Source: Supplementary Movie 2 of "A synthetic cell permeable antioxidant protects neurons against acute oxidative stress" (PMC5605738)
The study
The authors test Proxison, a synthetic flavonoid with a lipophilic hydrocarbon tail, against natural flavonoids and other antioxidants, using cell-free assays, neural cell lines under acute oxidative stress, and zebrafish embryos.

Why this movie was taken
It is one of a pair of live recordings of SH-SY5Y human neuroblastoma cells given 400 µM tert-butyl hydroperoxide (tBHP), an organic peroxide that generates peroxyl radicals. Movie 1 is tBHP alone; this one is tBHP in the presence of 1 µM Proxison. The file was matched by its caption and file order; no label in the frames confirms the treatment. It is a single grey-scale field that looks like phase contrast, with no fluorescent marker, taken with the Cell-IQ system over 5 h. The frame interval is not stated, and no clock or scale bar is visible in the frames seen. The black side bands are not part of the image.

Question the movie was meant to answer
How do the shape, surface and survival of cells exposed to tBHP together with Proxison change, if at all, over 5 h?

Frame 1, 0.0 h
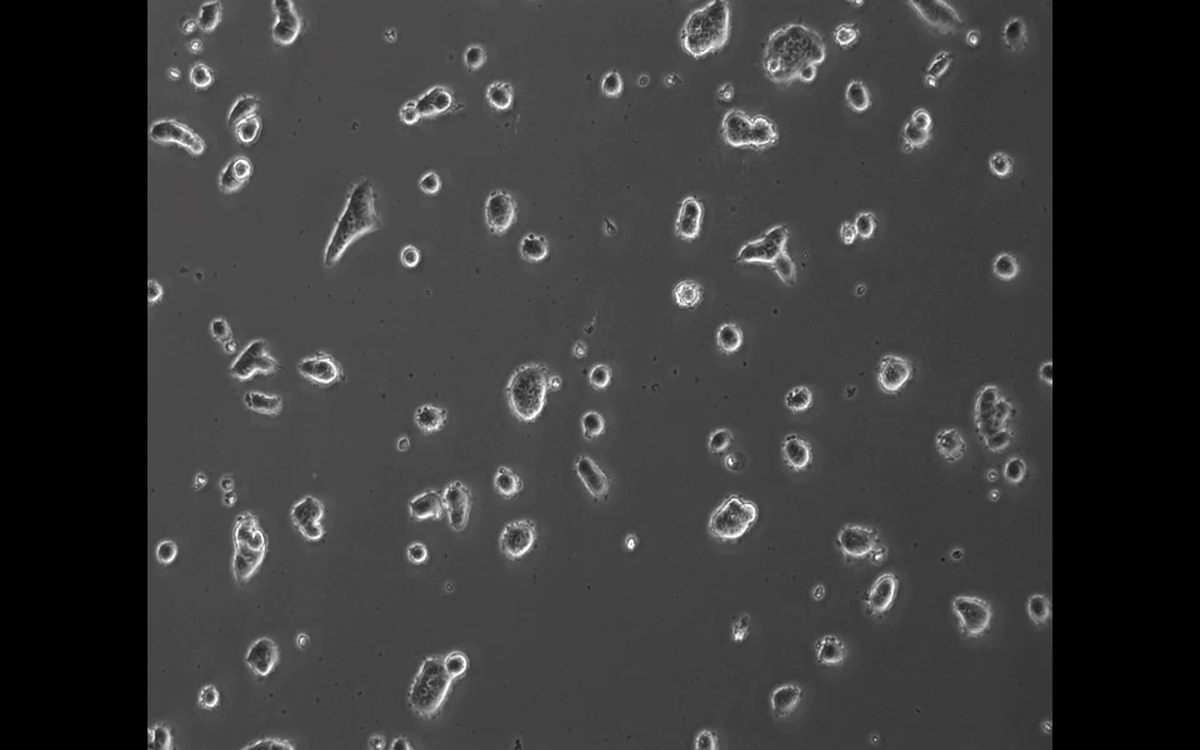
These are SH-SY5Y cells, a human neuroblastoma line that normally grips its substrate through integrins, spreads on an actin cortex and extends short neurites. tBHP challenges that state: it enters cells readily, consumes glutathione as peroxidases detoxify it, and reacts with iron to give alkoxyl and peroxyl radicals that propagate lipid peroxidation. In other cells this damages mitochondria, disturbs calcium and loosens the membrane from its cortex, so blebbing, rounding and lysis are the changes to watch for. Proxison's hydrocarbon tail should place its radical-scavenging flavonoid in the membranes, where it could break these chains.

The culture is sparse and already mixed in form. Most cells are compact, round or oval with bright phase halos, indicating thick, weakly spread bodies, while a few remain flattened, such as the long tapering cell and its angular neighbours in the close-up. Several cells, including rounded ones, carry small knobs around their margins, probably early blebs, although short protrusions would look similar. Small bright bodies may be dead cells or fragments. Most larger cells keep a continuous outline and textured interior, so there is no widespread lysis yet. One frame cannot separate early peroxide injury from incomplete spreading after plating or handling stress.

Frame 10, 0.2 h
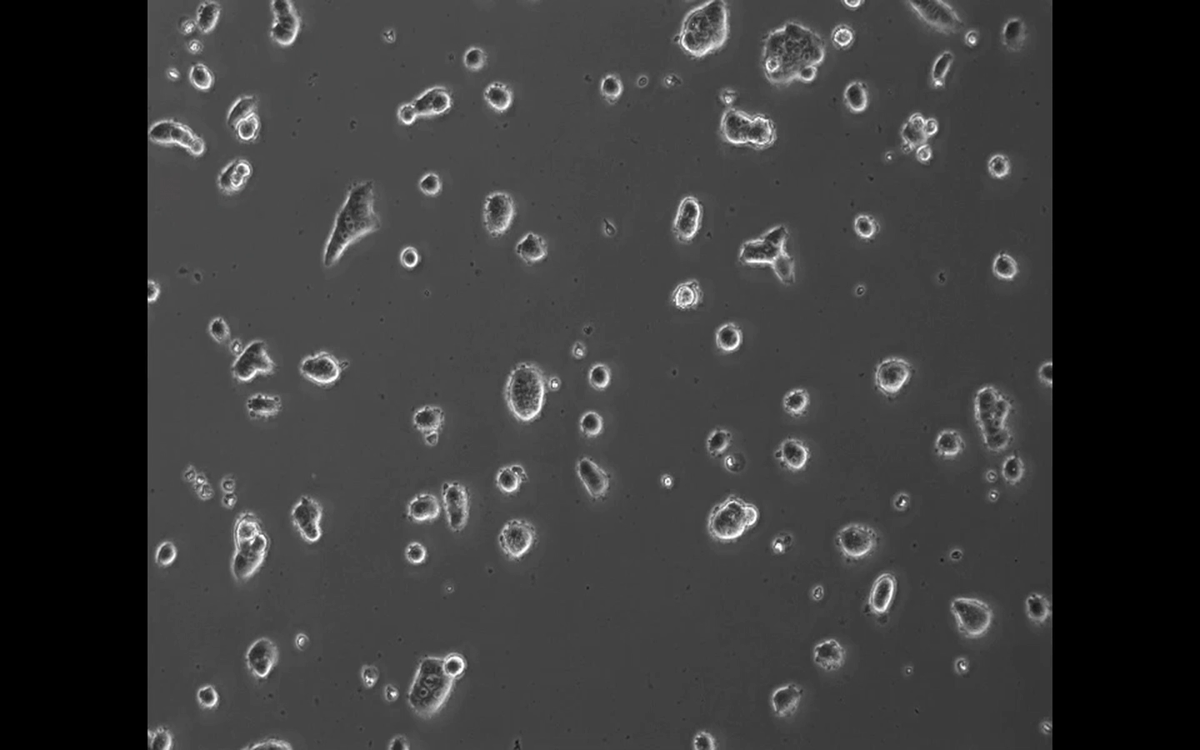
A few attached cells are pulling in their edges while many surfaces stay active, which suggests that cortical tension is locally starting to win over adhesion. In the three-armed group, the pointed arm shortens to a blunt end, and one of two neighbouring cells lower in the field draws in its corners and rounds up, opening a gap between them. Actomyosin contraction, perhaps through Rho kinase, with weakening focal adhesions could do this; in other neuronal cells hydrogen peroxide drives blebbing and contraction through ROCK1 and myosin IIA (PMC5348499), but ordinary motility could too.

Marginal knobs have changed position and number on several cells, and new ones ring the formerly smoother oblong cell. This turnover favours dynamic blebs over fixed protrusions. One two-lobed cell or pair has become a cluster of rounded lobes, probably by large blebbing or fragmentation. Small bright bodies have shifted or gone, as loosely attached debris would, so their loss is not evidence of lysis. The long tapering cell and the largest bodies cover slightly more ground rather than less, so contraction is not general; protection by Proxison cannot be judged this early.

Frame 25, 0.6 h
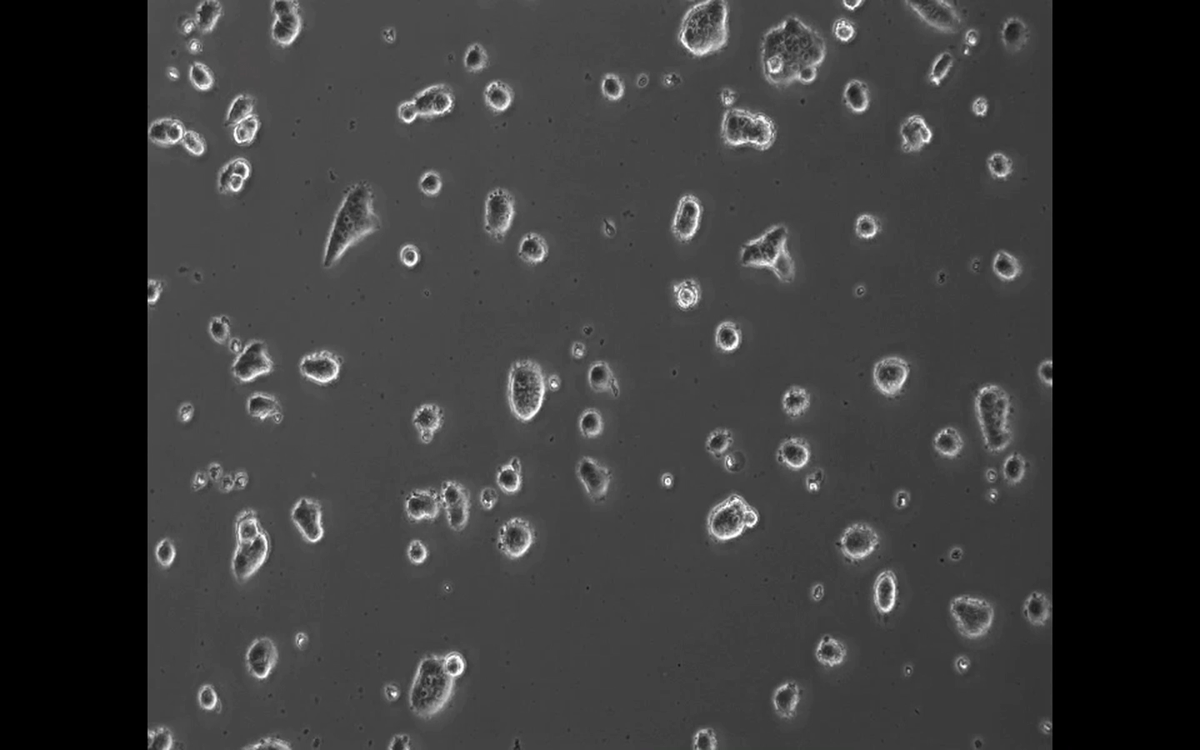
The cells are remodelling their surfaces rather than collapsing: blebs seem to be both forming and retracting, which needs a working cortex and ATP for actomyosin. The cluster of rounded lobes reported earlier is now a compact body, so reversible large blebbing fits better than terminal fragmentation, although a lobe could also have detached as one of the nearby small bodies. The lobed column of cells smooths into an oval, while the oblong cell loses its side projection but keeps a knobbed margin. One small round cell puts out a tapered extension.

Adhesion is uneven, and in places it is growing. The large knobbed body near the upper edge, probably a cluster of cells, pushes out a pointed corner, as actin-driven protrusion would. The long tapering cell stays spread, and the three-armed group keeps its grip as its lower cell draws closer against its neighbours. One curved cell or pair now appears as separate rounded bodies, perhaps by contraction, separation or division. Lysis is not evident. These changes arrive in one image step of about 0.4 h, whereas blebs in other cells expand within about 30 s and retract in 1–2 min (PMC4632591), so individual bleb cycles cannot be read. Protection by Proxison remains unproven.

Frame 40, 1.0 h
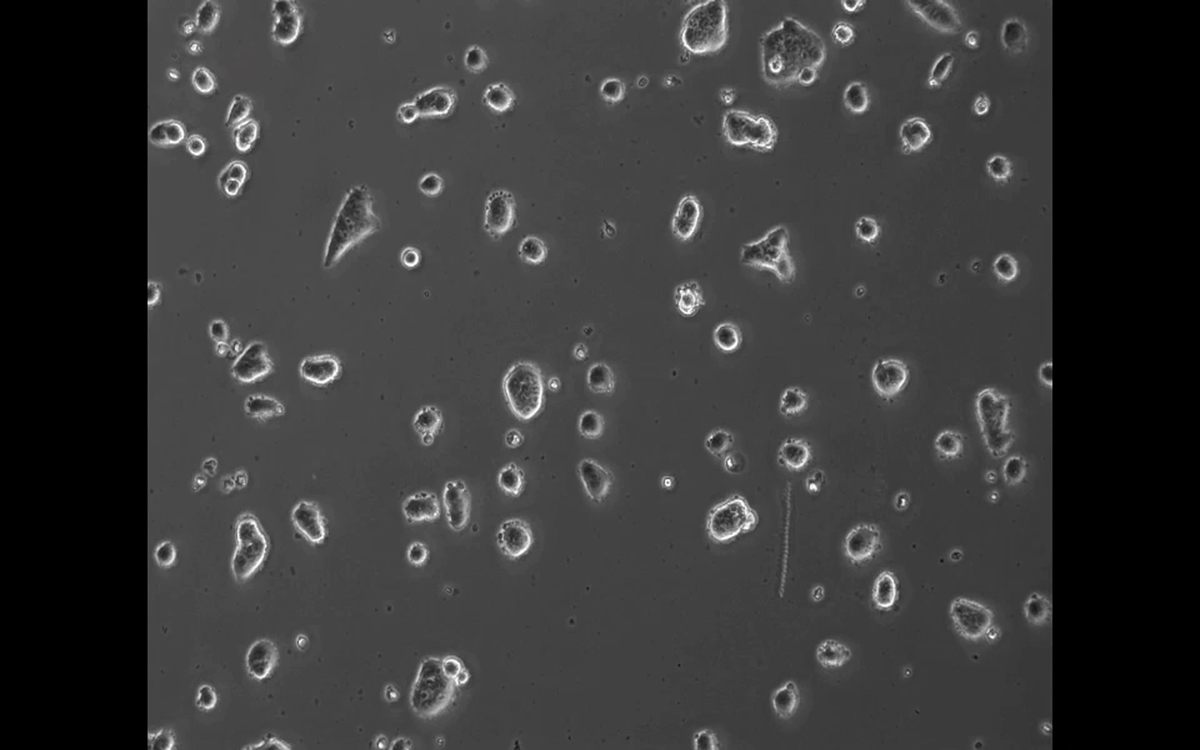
Some cells are respreading while others contract, and blebs and lobes are still being exchanged. The large cluster near the upper edge is the clearest spreading case: its once round, knobbed outline is now a broad polygon covering about a tenth more area than at the start. That needs new protrusion and adhesion, which fits working actin and remaining ATP.

Two small round cells withdraw their tapered extensions, including one with a knobbed margin afterwards, so these were short-lived protrusions rather than stable neurites. The central oval cell or cluster broadens and loses many marginal knobs, and a lobed pair elsewhere becomes one smooth, bean-shaped body. Such smoothing suggests that actin and myosin can still rebuild the cortex under blebs.

Other cells move the opposite way: two knobbed neighbours part as contacts between them are lost, and one bright round cell becomes more lobed. The large lower cell now carries two rounded bodies instead of one, either a new bleb or a cell fragment that settled there. The long tapering cell holds its spread area although its broad end is drawing in a little. The isolated beaded filament joins no cell and is probably debris. Widespread lysis is absent, but this cannot be credited to Proxison here.

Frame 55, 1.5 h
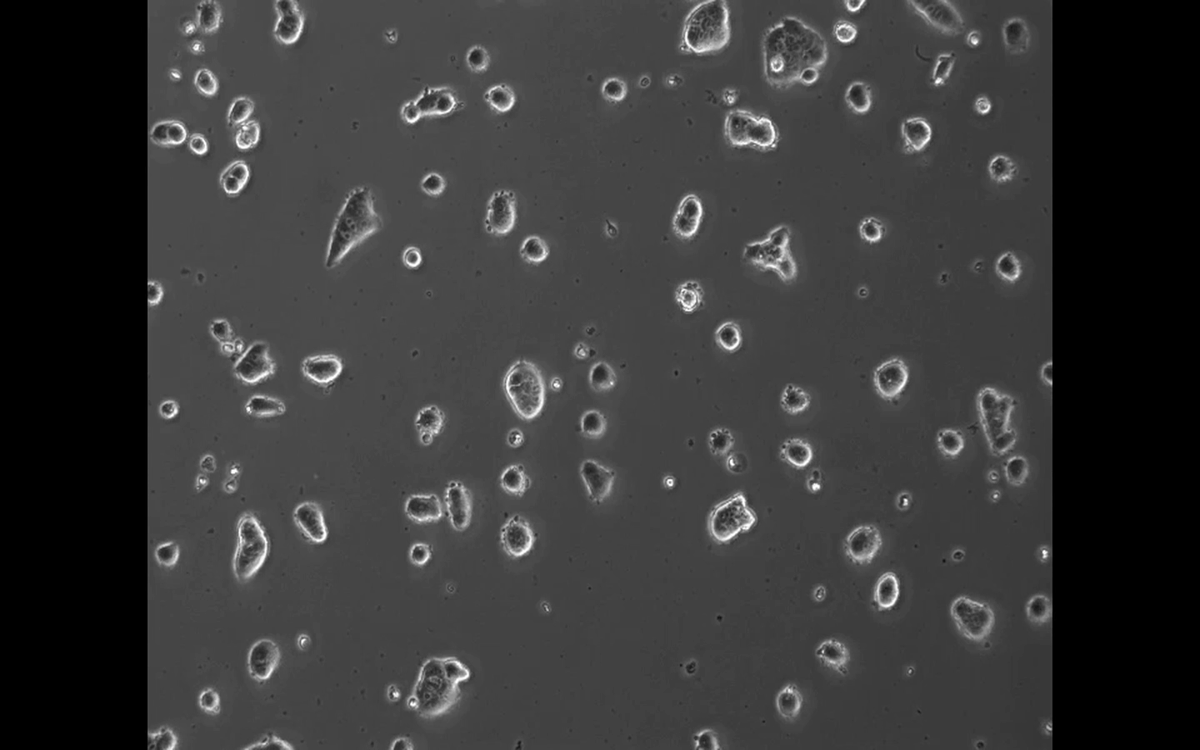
The cells are still reworking their cortex, with some retracting blebs while others keep or gain them. The small oblong cell and one of the paired knobbed neighbours smooth their margins, and the long tapering cell keeps its grip. The large lower cell replaces its two rounded bodies with one angular projection continuous with it. This favours living lobes, or a small attached cell, over an inert fragment, although a body could also have drifted off. Another large cell likewise trades rounded side lobes for a pointed corner, and a nearby small cell becomes more angular, probably through renewed actin-driven protrusion or adhesion.

The central oval body develops a sharp bright crease running inward from one flank. This could be an infolding cortex or, if the body is a cluster, a new boundary as one member rounds up against its neighbours.

Contraction continues elsewhere: the three-armed group draws into rounder lobes with bright granules inside one arm, and an elongated cell or pair becomes constricted into several. Many margins remain knobbed, so blebbing has not stopped. The beaded filament is gone with no effect on any cell, supporting debris. Lysis is not evident; partial recovery is possible in single cells, but Proxison's part in it cannot be isolated here.

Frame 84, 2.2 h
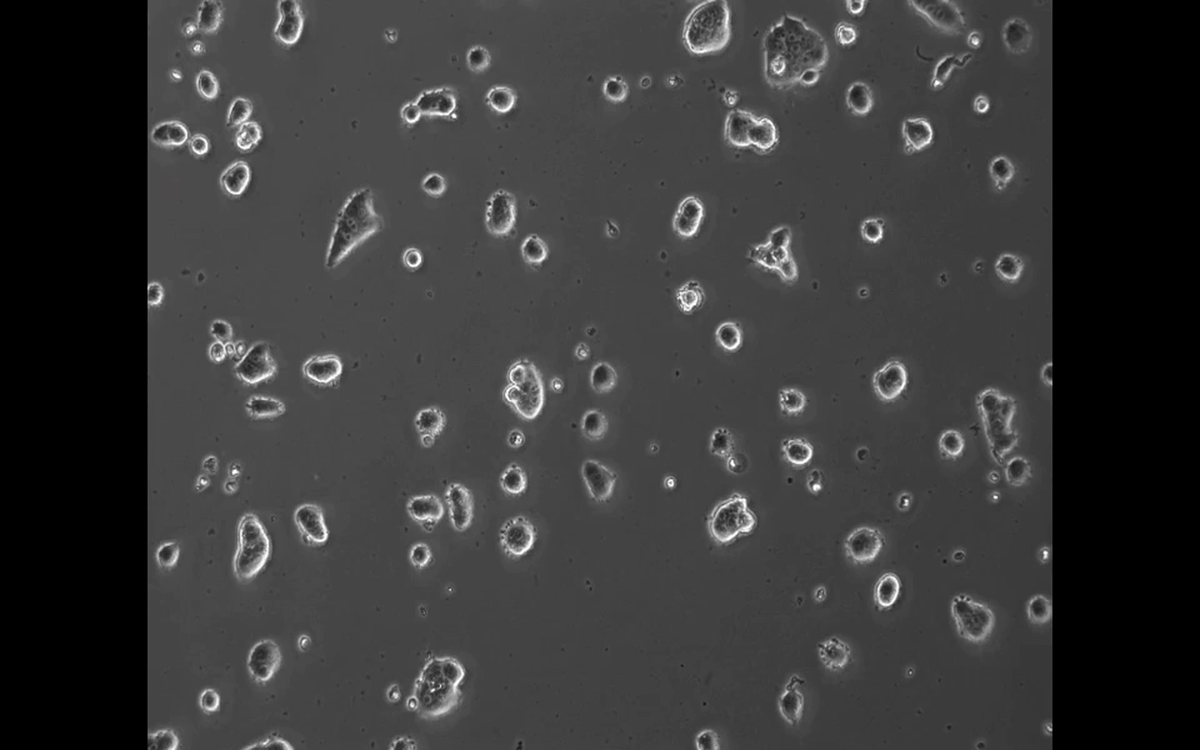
The cells are still remodelling, and the main event is in the central oval body, where two equal, bright-rimmed round bodies bulge side by side from the flank that carried the crease. Giant blebs over a weakened cortex could look like this, but their dense, bright rims and slow appearance fit rounded cells at least as well. If the oval is a cluster, one member may have just divided or two may have rounded up; no nuclear or membrane marker decides. In the tBHP-only recording, by contrast, lobes at this stage are already becoming pale, smooth balloons with weak halos.

Contraction continues elsewhere. The large lower cell draws in its angular projection and becomes lobed and knobbed, and the three-armed group now covers about 15% less area than at the start, consistent with contraction overcoming adhesion.

Recovery-like changes run alongside: a small two-lobed cell becomes a smooth oval, and a constricted elongated body merges most of its lobes. Two compact cells put out thin, crooked processes, either new protrusions or retraction fibres; nearby filaments may be debris. A small granular body leaves its place near the field's edge as a similar one joins the small cluster beside the angular cell, so it probably drifted rather than lysed. The tapering cell stays spread. Most bodies remain intact, but viability is unresolved.

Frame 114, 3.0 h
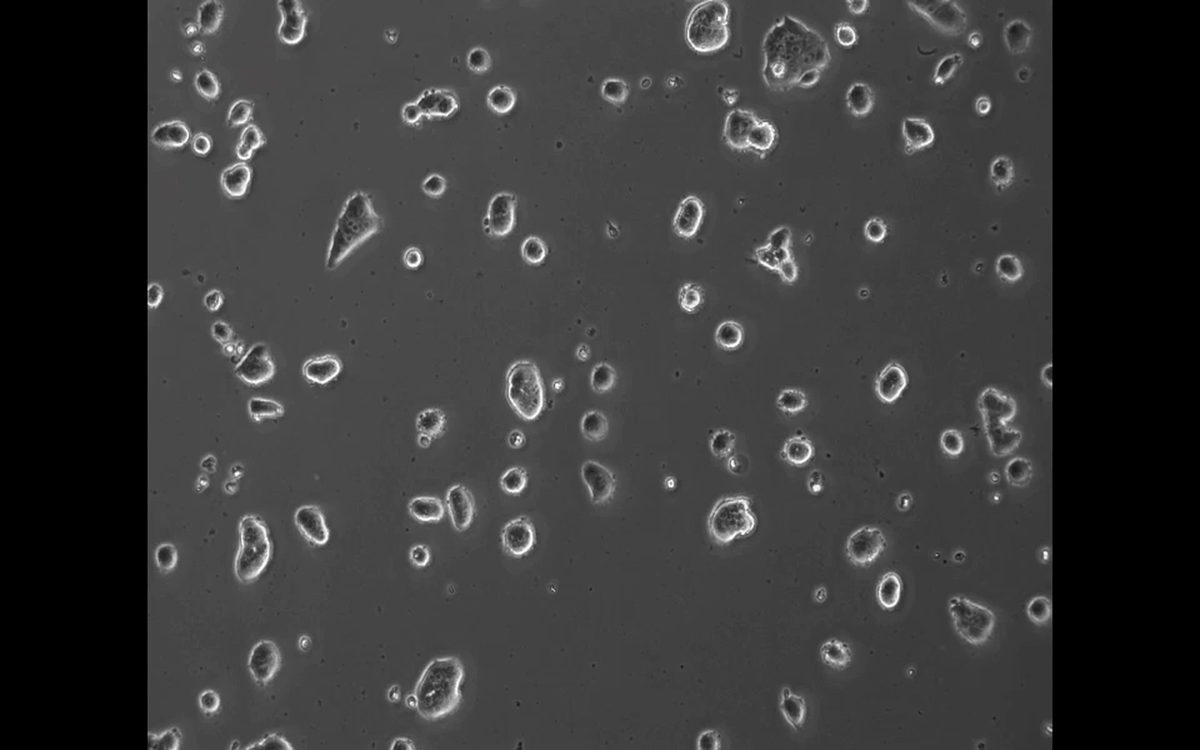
The central oval body takes its two round lobes back in, so whatever rounded or bulged there has reversed. The lobes first flatten into two dark zones either side of a cleft, then the flank is a smooth oval by about 2.7 h, two image steps after they were prominent. The merging shows that they belonged to the oval rather than to settled neighbours. Bleb retraction, in which a rebuilt actomyosin cortex draws the membrane in, could do this, but normally takes only minutes in other cells (PMC4632591); two rounded or newly divided cells respreading into a cluster would suit the slower course. Both need a working cytoskeleton.

The large lower cell likewise becomes a smooth bean shape, and several smaller margins lose knobs. Peroxide may be running down as cells detoxify it, but that is a guess. Two compact cells withdraw their crooked processes, one completely and one to a stub, so neither was a stable neurite.

Contraction continues locally: the elongated cell or group near the edge of the field folds into a deep notch, and a round cell becomes constricted. The drifting granular body moves off from its small cluster, so it was weakly attached. The tapering cell keeps its area. In the tBHP-only recording most bodies are ballooning and losing their halos by now; none does so here, though outlines alone cannot prove viability.

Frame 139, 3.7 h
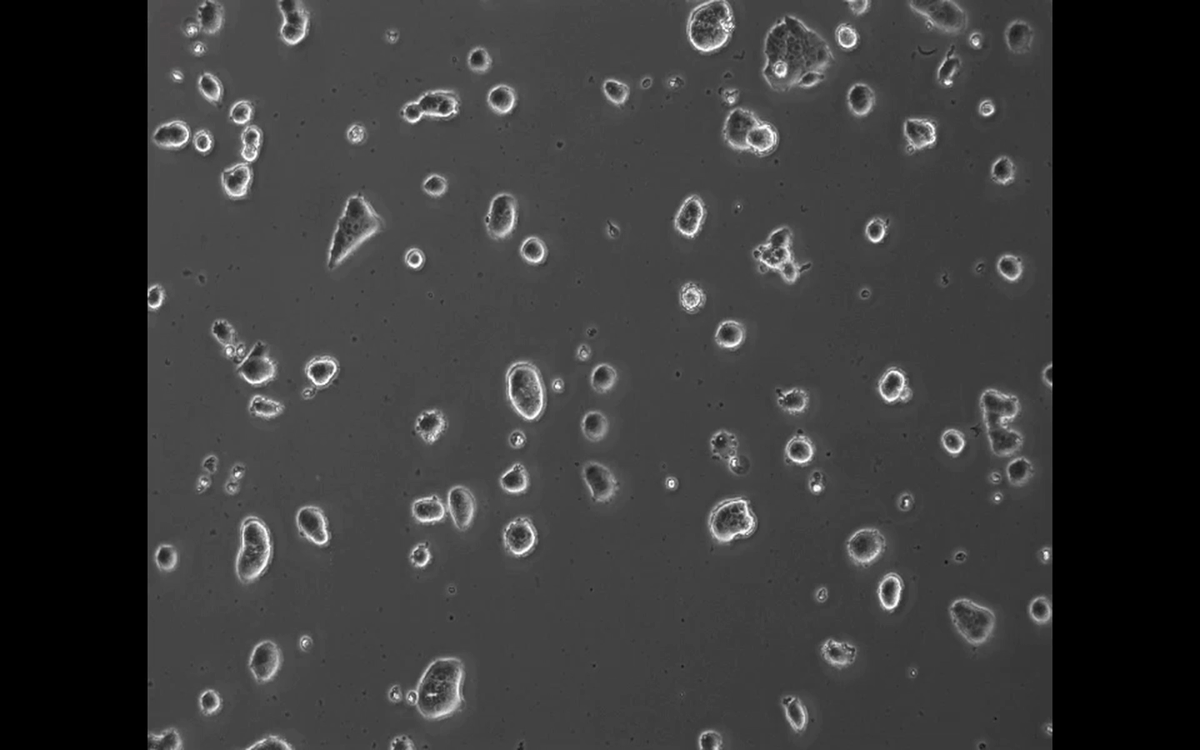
The cells remain locally contractile while much of the culture holds its shape. The central oval body keeps its repaired contour, the large lower cell stays smooth, and a pear-shaped cell loses its corner knobs, so some surfaces stay settled for more than an hour. Injury-like remodelling continues elsewhere: an oval cell below the tapering one shortens into a compact body as a small particle appears beside it, perhaps a shed bleb or a fragment that drifted in. Another smooth oval, already about a fifth smaller than it was at 1.5 h, gains side lobes. One knobbed cell becomes darker and rougher, possibly from deeper damage, though its membrane integrity cannot be judged.

The small granular body that had drifted from its cluster travels along a roughly straight path past the tapering cell, then stops. Such repeated moves fit a detached, possibly dead cell carried by the medium rather than a crawling one.

The three-armed group extends a crooked process. The tapering cell is still anchored at its narrow tip, but its broad end rounds off and its area begins to fall, the mildest version of the same loss of spreading.

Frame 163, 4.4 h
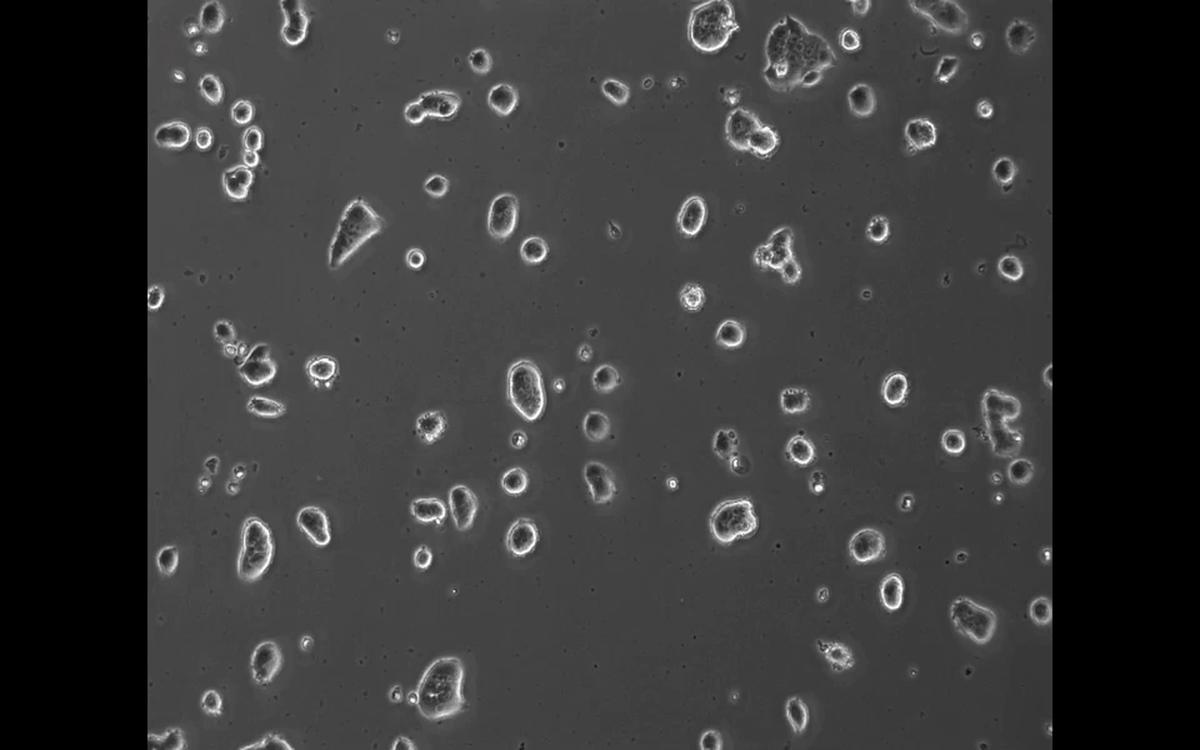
The cells are still turning over their protrusions and blebs, with most bodies intact, so a contractile, working cortex persists late in the exposure. The small oblong cell beside the angular pair sends a tapered process toward its neighbour by 3.9 h and withdraws it by 4.4 h, while the three-armed group loses the crooked process noted at 3.7 h. Neither became a lasting neurite. A cell with a pointed top rounds into a smooth disc.

A few cells are shrinking as they tighten. The oval that had gained side lobes takes them in but now covers about a third less area than at 1.5 h. The rounded cell below the tapering one has become a small, bright-rimmed body and exchanges its single attached particle for several small round ones along its margin. Sustained contraction with weakening adhesion explains both; early apoptosis is possible in either, but there is no marker to test it.

A two-lobed cell constricts into two touching bodies, by contraction, fragmentation or late division; outlines cannot decide. The drifting granular body leaves the field or floats out of focus without remnants. The tapering cell keeps its narrow tip in place while its broad end retracts further. Lysis is not evident, and none of the pale ballooning of the tBHP-only recording appears, although survival itself is untested.

